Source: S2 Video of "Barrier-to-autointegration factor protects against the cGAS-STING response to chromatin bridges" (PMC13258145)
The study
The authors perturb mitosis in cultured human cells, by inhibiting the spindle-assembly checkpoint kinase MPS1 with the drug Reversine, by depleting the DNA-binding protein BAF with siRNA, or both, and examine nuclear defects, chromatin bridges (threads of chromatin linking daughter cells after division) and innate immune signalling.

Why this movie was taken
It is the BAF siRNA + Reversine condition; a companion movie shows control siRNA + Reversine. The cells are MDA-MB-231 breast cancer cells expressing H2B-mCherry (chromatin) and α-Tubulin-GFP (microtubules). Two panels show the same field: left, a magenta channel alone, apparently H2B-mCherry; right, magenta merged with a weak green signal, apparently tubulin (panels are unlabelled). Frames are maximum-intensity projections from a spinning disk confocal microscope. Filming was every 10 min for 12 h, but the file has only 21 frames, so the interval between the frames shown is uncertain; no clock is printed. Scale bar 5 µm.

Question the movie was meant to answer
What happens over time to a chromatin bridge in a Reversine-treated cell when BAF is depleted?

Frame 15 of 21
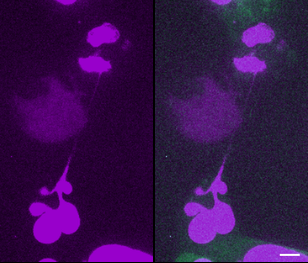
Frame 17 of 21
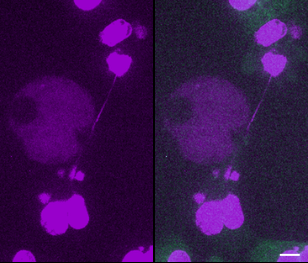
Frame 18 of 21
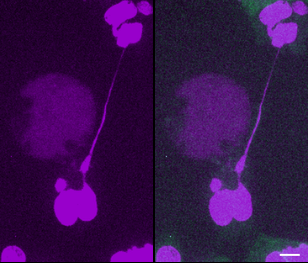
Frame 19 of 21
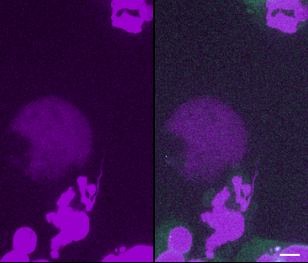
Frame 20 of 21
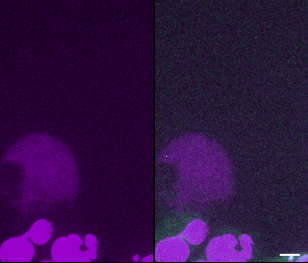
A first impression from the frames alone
Bridge gains H2B while it lengthens, one frame before it is lost. Frames: the thread goes from barely detectable near the lower base to continuous and thick at about 29 µm, with more than twice the H2B signal, while the daughters move 4-5 µm apart. Established: passive stretching should lower histone signal per length. Inference: nuclear chromatin was pulled into the canal in a burst, so the tether yielded at its nuclear base before failing. Better focus, or folding back of the thread, could also add signal.

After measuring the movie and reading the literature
Chromatin bridge brightens ten minutes before it breaks
In the one BAF-depleted cell pair filmed, the DNA thread between daughter cells became longer and brighter along its lower part in the last ten-minute frame before it broke; part of this is probably real, but loss of focus in the preceding frames exaggerates it and where the extra chromatin came from was not tested.

What cannot be tested comes first. The tests that would show chromatin moving from nucleus to bridge (photoactivated H2B, unclipped mass balance) and rule out focus (z-stacks) are impossible on these clipped projections. The finding is one bridge, one breakage, one ten-minute step; no second breakage could be measured.

Within that limit the observation holds. Between frames 17 and 18 (160 to 170 min by the figure's stamps) the bridge lengthens from 22.8 to 28.0 µm and its background-corrected H2B rises from 8.9k to 41.7k units, with null tracks within about ±1k. The upper 10 µm keeps nearly the same signal and a bump at the same distance from the upper nucleus; added length and signal lie below, increasing toward the lower base.

Several measurements speak against taking the jump at face value. In frames 16 and 17 the lower cell's lobes lose most of their saturated pixels (417 to 98 and 129) while haze doubles, then recover in frame 19: chromatin left focus and came back. Frame 17 is slightly wider than frame 18 at 14 µm. Per unit length, frame 18 only regains the level of the young bridge in frames 1-2 (about 402 and 370 against 372 per px). The same bridge brightened 1.7-fold at frame 14, subsided, and did not break. The control bridge shows one focus-like dip with 2.2-fold recovery in 71 steps. The pale neighbour's edge complicates background in mid-bridge.

Focus alone still fits less well. Segments 10-14 µm from the upper nucleus have similar widths in frames 16-18 but two to four times more H2B in frame 18, and the lobes remain blurred in frame 18, when the bridge is already bright. The most likely reading (55%) is a real but overstated gain, most simply chromatin or a lobe drawn from the lower nucleus. Nuclear origin, a burst, yielding as a cause of breakage and a role of BAF are inferences.

The source paper prints this bridge at 170 and 180 min but not at 160 min, and scores only breakage; S13 Fig does the same in HeLa. The nearest opened paper, PMC7347108, reports non-uniform stretching before breakage in 23 of 25 bridges, actomyosin dependence and nucleosome loss on stretching. What is left as new is a one-sided H2B gain in a single bridge, not proven to be inflow. It is worth a check with unclipped z-stacks every 1-2 min, not a conclusion.

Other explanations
1. Focus or z-range recovery alone, about 25%. For: lobe dropout and haze, wider nuclear halo in frames 16-19, S1 dip and 2.2x recovery, 14 to 15 reversal with broadening. Against: similar-width segments gain 2-4x; lobes stay blurred in frame 18.
2. Drawn-out lobe counted as bridge, about 10%. For: teardrop at the base and frame-14 taper (208-522 per px over the lowest ~6 µm). Against: raised signal reaches ~18 µm above the base. Not separable from inflow without photoactivation.
3. Fold-back or recoil, about 9%. For: adds signal without new chromatin; widths are near the resolution limit. Against: straight and 5 µm longer.
4. Exposure or display change, under 1%: medians and clip levels steady, upper 10 µm unchanged.

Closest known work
Nearest: PMC7347108 (Science 2020, opened in passages). Bridge extension and actomyosin force are required for breakage; 23 of 25 bridges stretched non-uniformly beforehand, a taut segment extending while a slack one retracts; stretching depletes nucleosomes. Same: uneven change along an extending bridge before breakage. Left as new: an H2B gain on one side, in 1 bridge, not proven to be inflow.
PMC12528419 (EMBO J 2025, opened in passages): bridges under tension deform daughter nuclei, LINC and lamina at the base. Same: loaded nuclear base. Different: no H2B inflow in passages read.
PMC8505897 (2021, opened in passages): stretching-associated breakage and retraction of bridges in mitosis. Different stage; no pre-break thickening in passages read.
PMC3206950 (abstract only): chromatin extrusion through lamina breaks; no bridge.

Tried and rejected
A check paths strayed through lobes and the pale cell; replaced by waypoint-guided tracking. A check guides missed the thread in frames 1-3; those values are discarded. Automatic S1 detection failed twice and is discarded; line fitting worked. Halo-width focus test is only suggestive: the halo stays wide in frame 18. Dropped on rechecking: the claim that frame 18 exceeds every earlier frame; true of totals, false per length (frame 1 ~402, frame 18 ~372 per px). Green too weak to judge the canal.

